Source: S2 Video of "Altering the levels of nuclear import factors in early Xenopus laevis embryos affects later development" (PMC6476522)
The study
The authors inject mRNA for nuclear import factors into one or both cells of two-cell Xenopus laevis embryos, so that the two halves of the embryo carry different amounts, and follow later development. The mRNA doses were chosen from earlier work on nuclear size.

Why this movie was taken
It follows a live embryo at the neurula stage in which the two halves were treated differently, to maximise the difference between them. The left side received importin α plus GFP-lamin B3 mRNA; the right side received NTF2 mRNA. Left and right presumably mean left and right in the image. Single panel, one whole embryo, brightfield, 22°C; no fluorescence channel is described for this movie, so the yellow-green and blue colours are not markers. One frame every 5 min, 37 frames, 3 h in total; the caption gives the stage as 22 h post fertilization. No printed clock or scale bar.

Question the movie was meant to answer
How do the neural plate and the shape of the embryo develop over these hours, and do the two sides behave alike or differently?

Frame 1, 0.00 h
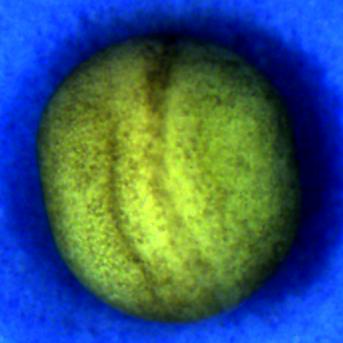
The Xenopus neurula is turning its dorsal ectoderm into a neural tube, and here the dorsal side faces us. In Xenopus generally, neural plate cells intercalate toward the midline, narrowing and lengthening the plate, while apical constriction bends it at hinges and packs surface pigment into dark lines. Neural folds then rise and fuse over the notochord.

The first cleavage usually approximates the future midline: in companion embryos of this study injected on one side, the tracer's edge runs close to the midline. Importin α carries NLS-bearing cargo, including lamins, into nuclei, and with extra lamin B3 it should enlarge them. Excess NTF2, the RanGDP carrier, limits import of large cargo and shrinks nuclei (PMC8654834). The test is whether this early imbalance alters later tissue shaping; nuclei are not visible here.

Neurulation is already advanced: a midline groove, deep and dark at one end and shallower along the trunk, separates two raised bands. Whether the folds beneath have met cannot be read from the surface, because a companion GFP-injected embryo keeps a similar dark trough after its folds come together. The halves already differ. On the presumed importin α/lamin side, a sharp pigmented furrow bounds the band and curves along most of the axis; on the NTF2 side, the matching boundary is faint and the flank smooth and convex. Tilt and shading could contribute. I cannot yet assign head and tail confidently.

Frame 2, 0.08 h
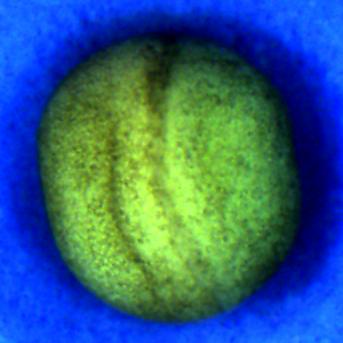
The neural folds make no measurable progress in these five minutes. The midline groove, the two raised bands and the pigmented furrow on the presumed importin α/lamin side keep their positions and spacing, and the embryo's outline is unchanged. The tint shift, strongest over the NTF2 flank, is an illumination or colour-balance change, not a tissue response.

That stillness fits how neurulation works in Xenopus generally: each cell's apical shrinkage and intercalation is small, and fold movement emerges only as many cells' contributions add up over tens of minutes. Cells may well be contracting in pulses here, but individual cell outlines cannot be resolved at this scale.

The left-right difference survives unchanged, with a sharp furrow on one side and a faint boundary on the other, so it was not a single-frame artefact. Because the embryo has not rolled, a constant tilt could still exaggerate it.

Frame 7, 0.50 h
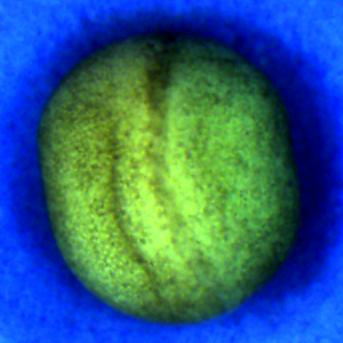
Both flanks are now creeping toward the midline. Over 25 minutes the pigment pattern in each flank shifts inward by roughly 1% of the body's width, the two sides in opposite directions, so this is not simply the whole embryo settling or rolling. On the presumed importin α/lamin side, the far end of the furrow, away from the deep groove, moves most, a little over 1%. The tissue around the deep groove slides toward that end of the embryo, so the visible surface lengthens slightly as it narrows.

This is the pattern expected of convergent extension in plate and mesoderm, with the epidermis carried along, although surface movement alone does not show which layer drives it. Five minutes was simply too short to see it. The groove itself remains dark and hardly narrower, so closure there is not shown.

The two halves are converging at similar speeds so far. The sharp furrow versus faint boundary is therefore a difference in existing shape, while the NTF2 margin, pulling in by about 1%, is beginning to flatten.

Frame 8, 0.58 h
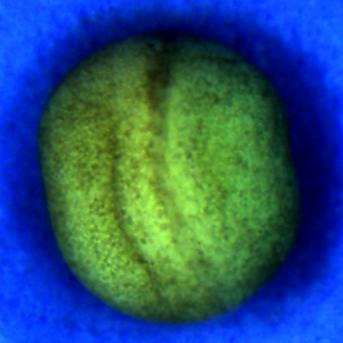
The flanks continue their slow inward creep, but five minutes brings it only to the edge of visibility. Pigment on the presumed importin α/lamin flank moves about 0.2% of the body's width toward the midline, the furrow's far end slightly more, and the NTF2 flank a similar small step in the opposite direction. Each step could be doubted alone; its direction matches the preceding 25 minutes. The overall dimming is a lighting change, so the slightly softer bands do not mean that the folds have flattened.

These movements are those of the outer layer. In Xenopus, neural plate and epidermis each have a superficial and a deep layer, and deep cells and mesoderm do much of the work of convergence. The surface is probably being carried by what happens beneath it, which this view cannot show. The left-right difference in furrow sharpness persists, with both flanks moving at comparable rates.

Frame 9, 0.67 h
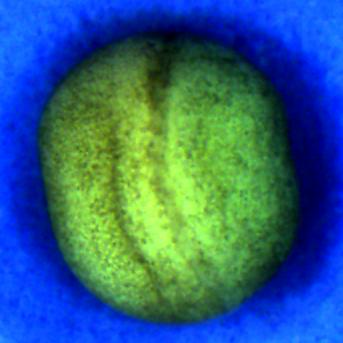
The neural folds hold their relief for another five minutes while the flanks take one more small step inward. The furrow's far end, on the presumed importin α/lamin side, shifts by about 0.3% of the body's width and the NTF2 flank by about 0.1% the other way, so the tissue neither springs back nor stops. The bands look brighter because the illumination rose, so this is not evidence that they are lifting or that their cells are losing pigment.

Slow one-way movement suggests that forces only slightly exceed resistance. In other work on Xenopus, tension in the surface ectoderm opposes the neural plate, and raising it slows closure (PMC9340557). A similar balance is probably at work here, but a movie without any cut or release cannot test this. The two halves move at comparable rates, so any effect of the nuclear import imbalance is so far clearest in shape.

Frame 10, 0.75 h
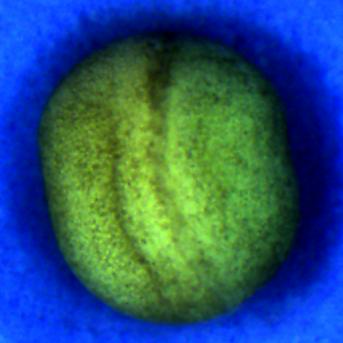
Epidermis on both sides keeps advancing toward the midline, and after 45 minutes the gain is plain. The NTF2 flank has moved in by about 1.6% of the body's width since the start, the opposite flank by about 1.2 to 1.8%, and the furrow's far end by about 2.5%. The NTF2 margin, convex at first, has flattened as its pigment pattern moved in with it. The darker flank in this frame comes with general dimming, so it does not show pigment concentrating through apical constriction.

Whether epidermis pushes or is pulled is disputed. One model has deep epidermal cells migrating to the midline and completing closure (PMC5106510); live imaging has argued that the ectoderm moves passively with the neural plate (PMC9340557). Surface brightfield cannot separate them. The flanks move at similar speeds, but the outline is changing mainly on the NTF2 side.

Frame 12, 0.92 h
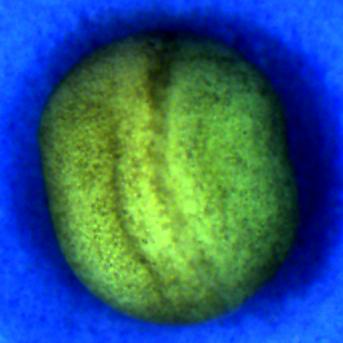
The embryo is slowly becoming longer and narrower. Ten minutes adds only about 0.3 to 0.5% of the body's width of inward flank movement, but since the start the body has lost about 4% of its width across the NTF2 flank and gained about 2% in length. The importin α/lamin surface has also stretched along the axis somewhat more than the NTF2 surface. The brighter bands follow the lighting.

In Xenopus generally, notochord and somite cells converge and extend beneath the plate, lengthening the trunk as the folds close, and somitic convergence is itself needed for closure (PMC9868421). Narrowing with lengthening fits such movement here, although the curved dorsal surface is foreshortened and the mesoderm is hidden.

The surface epithelium remains continuous, with no shed cells or spreading pale patches. At 55 minutes the left-right asymmetry lies in shape and perhaps in the amount of lengthening.

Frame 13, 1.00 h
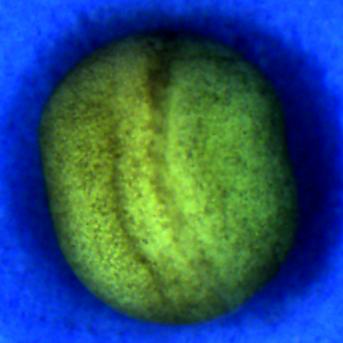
After an hour, both flanks have converged on the midline by similar amounts. This five-minute step is small, but the NTF2 flank has moved in by about 2% of the body's width since the start and the opposite flank by 1.6 to 2.4%. The NTF2 margin has receded by about 3% where it was once convex, so the outline there is now nearly straight. The slight dimming and softening of the flank's pigment pattern accompany a lighting change.

In other Xenopus work, impairing the somitic mesoderm on one side delays closure on that side (PMC9868421). Here neither flank stalls. What differs is stretch: the importin α/lamin surface has lengthened about 2% along the axis and the NTF2 surface about 1%, though foreshortening adds uncertainty. Because both halves were injected, no untreated side says which is nearer normal. The furrow difference persists.

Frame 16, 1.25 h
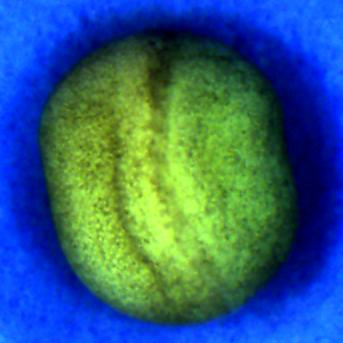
The flanks keep converging, and the NTF2 margin is passing from straight to slightly hollow. Over these fifteen minutes pigment in the NTF2 flank moves in by about 0.6% of the body's width and the opposite flank by about 0.7 to 0.9%. The dark spot beside the furrow travels with its surroundings, which is why its distance from furrow and midline seems constant. The bands' brightening comes with the lighting, not with the folds lifting.

The embryo as a whole has not spun: flank tissues at mid-trunk move toward each other, which a simple roll would not produce. The end away from the deep groove does drift toward the NTF2 side, so bending or a local twist could be added to convergence. In Xenopus generally, beating cilia later rotate the whole embryo, but nothing like that is seen. The hollowing margin is confined to the NTF2 side.

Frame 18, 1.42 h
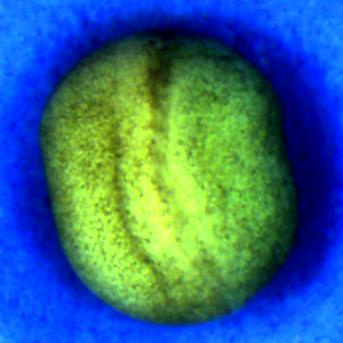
Both flanks advance again over these ten minutes, each by about 0.3 to 0.5% of the body's width, and the furrow's far end by about 0.6%, toward the NTF2 side. Pigment clusters beside the furrow keep their pattern because neighbouring cells move together, so the epidermis shifts as a sheet. The bands look brighter and less sharply separated because the lighting rose, which does not show fusion. The deep groove remains dark.

In earlier Xenopus work, enlarging nuclei advanced the onset of zygotic transcription and reducing nuclear volume relative to the cell delayed it (PMC5554259). If such timing shifts persisted into the neurula, the two halves might fold or extend out of step. Convergence in the two flanks is still roughly in step here, while the hollow in the outline is one-sided. Perhaps the injected mRNAs acted mainly earlier, or they affect extension more than convergence; this movie cannot tell.

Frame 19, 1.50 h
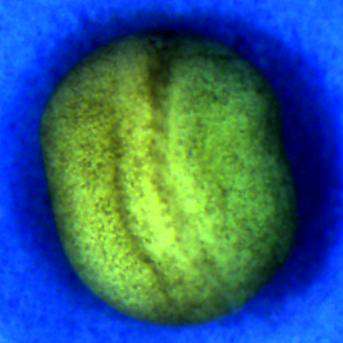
The two flanks still converge by a fraction of a percent of the body's width in these five minutes, and by the halfway point the result is a shallow waist on the NTF2 side. Since the start, that margin has receded by about 4 to 5% of the body's width where the waist lies, and the opposite flank's pigment has moved inward by about 3 to 4%. The bands look better separated again only because the lighting fell.

The mid-trunk midline has drifted about 1% toward the NTF2 half over the same 90 minutes. That could mean a slightly stronger pull on that side, or stronger advance from the importin α/lamin side, though a slight roll would also move it. In vertebrate embryos generally, the midline neural plate is attached to the notochord beneath, so large displacement is not expected even if forces differ. The furrow asymmetry persists, now joined by an asymmetry of outline.

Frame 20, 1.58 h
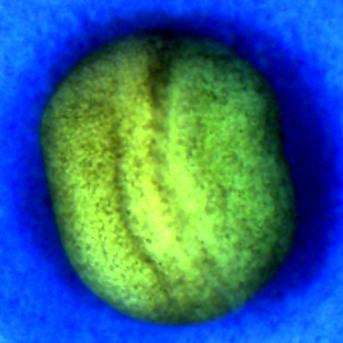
The flanking epidermis on both sides takes another small step toward the midline, about 0.2 to 0.4% of the body's width in five minutes. The furrow, its dark pigment patch and the flank's margin on the presumed importin α/lamin side move inward together, so their spacing stays nearly constant. Both flanks brighten together with the lighting, so this is neither pigment loss nor cell spreading.

Along the trunk, the surface view cannot establish whether the folds have fused. In Xenopus, a midline crease can remain where folds have met, so the trunk could already be closed, with only the deep end clearly indented. A companion GFP-injected embryo keeps such a dark trough after its folds come together. The present movement could then belong mainly to lengthening and narrowing of the closed trunk. A still-open trunk plate would look similar at this resolution. The furrow asymmetry is unchanged.

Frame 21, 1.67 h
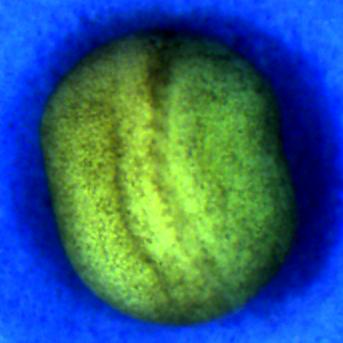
Both flanks converge a little further. On the presumed importin α/lamin side, the furrow has moved inward by about 3% of the body's width at mid-trunk since the start, nearly as much as that flank's margin, so the distance between them stays constant while both travel. The NTF2 flank continues inward from the other side. The dimming in this frame is a lighting change, and the larger pigment clusters can still be followed through it.

The furrow remains dark through bright and dim frames as it moves, so it is a stable feature of the tissue, but its darkness has two possible sources. In Xenopus generally, apical constriction concentrates pigment at hinges, while a valley can also look dark simply because it is shaded. Only the first would point to stronger constriction on this side. If the trunk is already closed, the furrow could instead mark the outer edge of the neural tube and somites. Its contrast has not changed, so it shows no progressive constriction.

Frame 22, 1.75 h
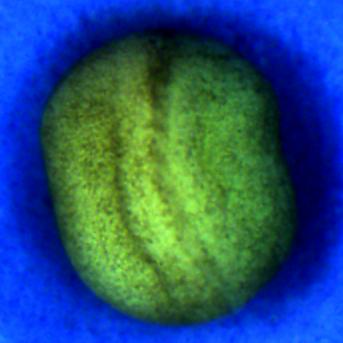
The NTF2 flank is becoming hollow while the body narrows. Its outer margin, convex at the start, now has a shallow waist, and its pigment pattern has moved inward by about 4% of the body's width. The opposite flank is smoothly rounded and has also moved inward, by about 3 to 4.5%. This five-minute step is small on both sides. The bands lose contrast because the lighting fell, so they have not flattened.

The midline groove bows gently, with its hollow side toward the NTF2 half, and the body's far end has been drifting to that side. The waist therefore formed during the past hour and three quarters, although some bow was present at the start.

In other Xenopus work, disturbing one flank changed neural plate length on that side (PMC9340557). The importin α/lamin surface has stretched more along the axis here, which fits a body bending toward its shorter NTF2 side. An oblique view or local indentation could also contribute.

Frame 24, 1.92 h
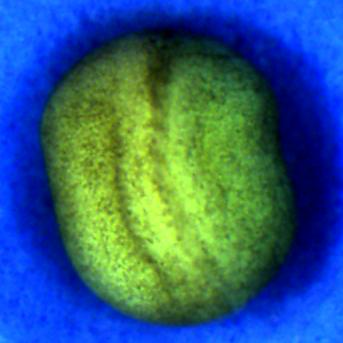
The NTF2 flank keeps moving inward over these ten minutes, by about 0.4% of the body's width, while the opposite flank at mid-trunk slows to about 0.15%. The waist deepens slightly as a result. Tissue at the furrow's far end still shifts toward the NTF2 side, by about 0.5%. The bands brighten with the lighting, so they have not lifted or lost pigment.

The faint boundary on the NTF2 side is still traceable at mid-trunk, and there the two bands look roughly equal in width. If these boundaries are equivalent edges of the neural tissue, both halves have narrowed to a similar extent there, and differ more in how sharply the edge is folded or pigmented. Equal band width does not extend to the flanks or to length: the NTF2 flank is narrowing more than the opposite one, while the importin α/lamin half is lengthening more. Tilt could distort these comparisons.

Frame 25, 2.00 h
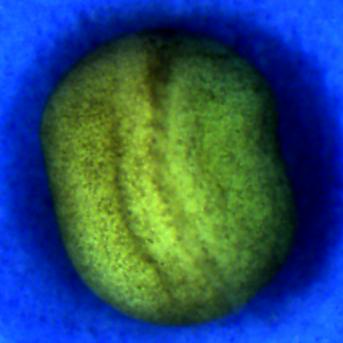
After two hours the embryo is clearly longer and narrower, with a distinct waist on the NTF2 side. Across the waist it has lost about 8% of its width, and it has gained about 3 to 4% in length. The NTF2 flank's pigment has moved inward by about 5% of the body's width and the opposite flank's by about 4 to 5%, while the furrow's far end has swung in by about 6%. The bands dim and lose contrast with the lighting, so they have not flattened.

The importin α/lamin surface has stretched about 3.6% along the axis, the NTF2 surface about 2.4%. Convergence with extension continues on both halves, but the NTF2 half gets less length for its narrowing. That would bend the body toward the NTF2 side, as seen.

No eye bulge is evident. The movie gives no firm measure of delay, because there is no sibling of the same batch to compare with and the tissue is visibly remodelling.

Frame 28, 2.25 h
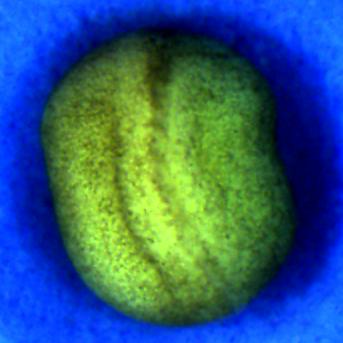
The two flanks are now moving at different rates. Over fifteen minutes, the NTF2 flank moves inward by about 0.7% of the body's width, whereas the mid-trunk flank on the presumed importin α/lamin side moves only 0.1 to 0.3% and its outer margin has stopped. The ring of pigment spots there keeps its arrangement, so that epidermis shows little sliding or crowding. The furrow's far end still drifts toward the NTF2 side. The brighter bands follow the lighting.

The waist in the NTF2 flank deepens, and pigment inside the flank moves with the margin, so shading does not explain it.

In Xenopus generally, deep-layer ciliated cells and ionocytes insert between the pigmented surface cells around these stages. This could be happening without visibly disrupting the pattern, but brightfield at this scale cannot show it.

The asymmetry now includes rate: convergence persists on the NTF2 flank while it wanes opposite.

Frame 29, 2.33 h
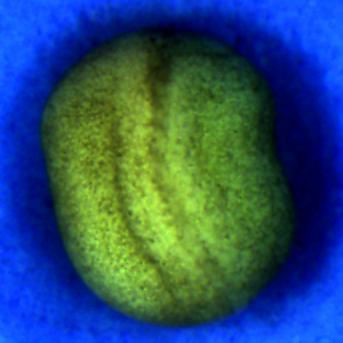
The NTF2 flank moves slightly further inward in these five minutes, while the opposite mid-trunk flank holds still. On the presumed importin α/lamin side, the ring of pigment spots and the dark spot just inside the furrow keep their spacing. The step on the NTF2 side is only about 0.2% of the body's width, but it continues the steady deepening of the waist. The dimmer bands follow the lighting.

The furrow's course offers a clue to head and tail. It runs beside the midline along the trunk, then curves inward at the end away from the deep groove. In Xenopus generally, the neural plate is broad at the head and narrows toward the tail. In a companion GFP-injected embryo, the horseshoe of the head folds closes into a broad dark trough, with a thinner line along the trunk. The deep groove here therefore probably marks the head end. A posterior notch near the blastopore, or foreshortening, could mislead me, and no eye or cement gland is visible to settle it.

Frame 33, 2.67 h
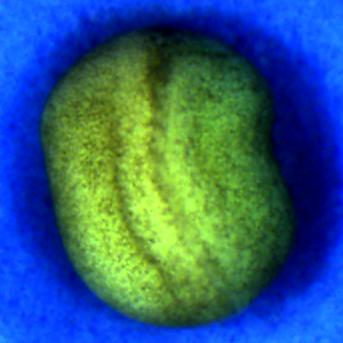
The flank on the presumed NTF2 side keeps drawing inward, now clearly faster than the other side. Over these twenty minutes its pigment moves in by more than 1% of the body's width and the waist deepens, while the opposite margin and ring of pigment spots stay put at mid-trunk. The light rises by the end, which should reveal more of a shaded edge rather than make it recede. At the probable tail end, the furrow still shifts toward the NTF2 side by about 0.6%.

The axial tissues probably extend less on this side, so the longer opposite half bends the body around it. The importin α/lamin surface is still lengthening, whereas stretch on the NTF2 surface is no longer increasing. A local inward pull or buckling of the flank could add to the waist, because the mid-trunk midline edges slightly back toward the importin α/lamin side. An effect of NTF2 is plausible, but one embryo cannot establish it. The deep groove stays indented, and closure there is not shown.

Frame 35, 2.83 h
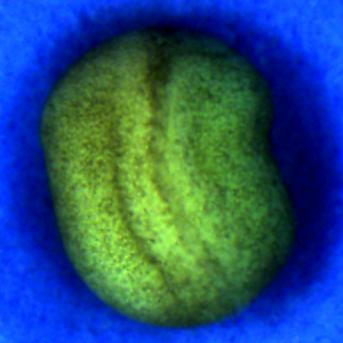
The NTF2 flank moves inward again over these ten minutes. Its margin recedes by about 0.7 to 0.9% of the body's width at the waist, and pigment inside the flank moves in by about 0.4%. Because the pattern moves as well as the edge, the falling light cannot account for it. The opposite flank and its margin are still at mid-trunk, while the furrow's probable tail end drifts slightly further toward the NTF2 side.

The waist lies nearer the deep-groove end than the middle, which suggests another reading. In Xenopus generally, the outline narrows between head and trunk as the body lengthens after neurulation. If the deep groove does mark the head, part of the waist could be such a boundary appearing on one side. The NTF2 half would then not necessarily be the more impaired one. Bending of the body toward a shorter NTF2 side, or a local buckle, remains possible.

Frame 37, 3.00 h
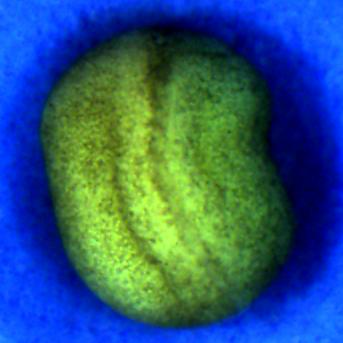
The NTF2 flank is still drawing inward beside the midline: its pigment moves in by about another 0.5% of the body's width and the waist deepens a little. This time the light rises, so dimming cannot explain the receding margin. The opposite flank stays put at mid-trunk, while tissue at the probable tail end continues toward the NTF2 side.

Over three hours the body has narrowed by about an eighth across the waist and lengthened by 5 to 7%. The importin α/lamin surface stretched about 5% along the axis, the NTF2 surface only about 2%, although the NTF2 flank narrowed more. The midline's bow has increased by a few degrees, so unequal extension probably bends the axis. Buckling of the flank, or a forming head-trunk boundary, may add to the waist.

The deep groove narrows only slightly and stays indented. Altered nuclear import could underlie the asymmetry, but without visible nuclei or an untreated sibling this movie cannot establish that, nor which half is abnormal.

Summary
The Xenopus neurula narrows and lengthens throughout these three hours, in steps of a fraction of a percent of its width every five minutes, so movement is hard to see between neighbouring frames. From the start, epidermis on both flanks moves toward the midline, as expected if it is carried by converging plate and mesoderm. The embryo goes from nearly round to kidney-shaped: length rises by 5 to 7% and width across the waist falls by about an eighth. The NTF2 margin is convex at 0.00 h, flat by about 0.75 to 1.00 h, shallowly hollow by 1.25 to 1.50 h and clearly waisted from 2.00 h. The waist therefore formed during the movie. Surface tissue at the end away from the deep groove, probably the tail, swings toward the NTF2 side by about 8% of the body's width. The deep groove narrows slightly and stays indented; since a companion GFP-injected embryo keeps such a trough after its folds meet, neither failed nor complete closure can be read from it.

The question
The two sides do not behave alike. Both flanks converge at similar rates for about the first hour and a half. After about 2 h, the importin α/lamin flank almost stops at mid-trunk while the NTF2 flank keeps moving inward. Along the axis, the visible importin α/lamin surface stretches about 5% and the NTF2 surface about 2%, the gap widening in the last hour. This fits less lengthening on the NTF2 side, with the body bending toward it, perhaps with local indentation; foreshortening makes the exact values uncertain. Closure of the neural plate is largely unanswered, because the bands and groove persist. The movie cannot say which half is abnormal, or link the difference to nuclear import: both halves were treated, nuclei are invisible, there is no untreated sibling, and this is one embryo.

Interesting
1. The NTF2 half narrows more but lengthens less. Across the middle of the body its surface narrows by about a fifth, against about 8% on the other half. Its tissue may be thickening or folding inward instead of extending, or the surface may be tilting out of view. I am confident of the asymmetry, less of the amounts. Tracking membrane-labelled cells in three dimensions, with sides swapped and each treatment given alone, would separate these.

2. The probable tail end swings toward the NTF2 side while the midline near the deep groove hardly moves. Unequal extension would bend the axis this way, but some rolling of the rear surface could add to it. Measuring notochord and somite length on each side would test it. Companion embryos marked on one side with H2B-GFP alone also converge and extend but remain round; they are not from a matched experiment.

3. The furrow is sharper on the importin α/lamin side from the start and its contrast does not change. Stronger apical constriction before filming is possible, as are unequal pigment or shading. The asymmetry is clear, its mechanism speculative. Sections stained for actin and phosphorylated myosin, with nuclear size measured on each side, would test it.

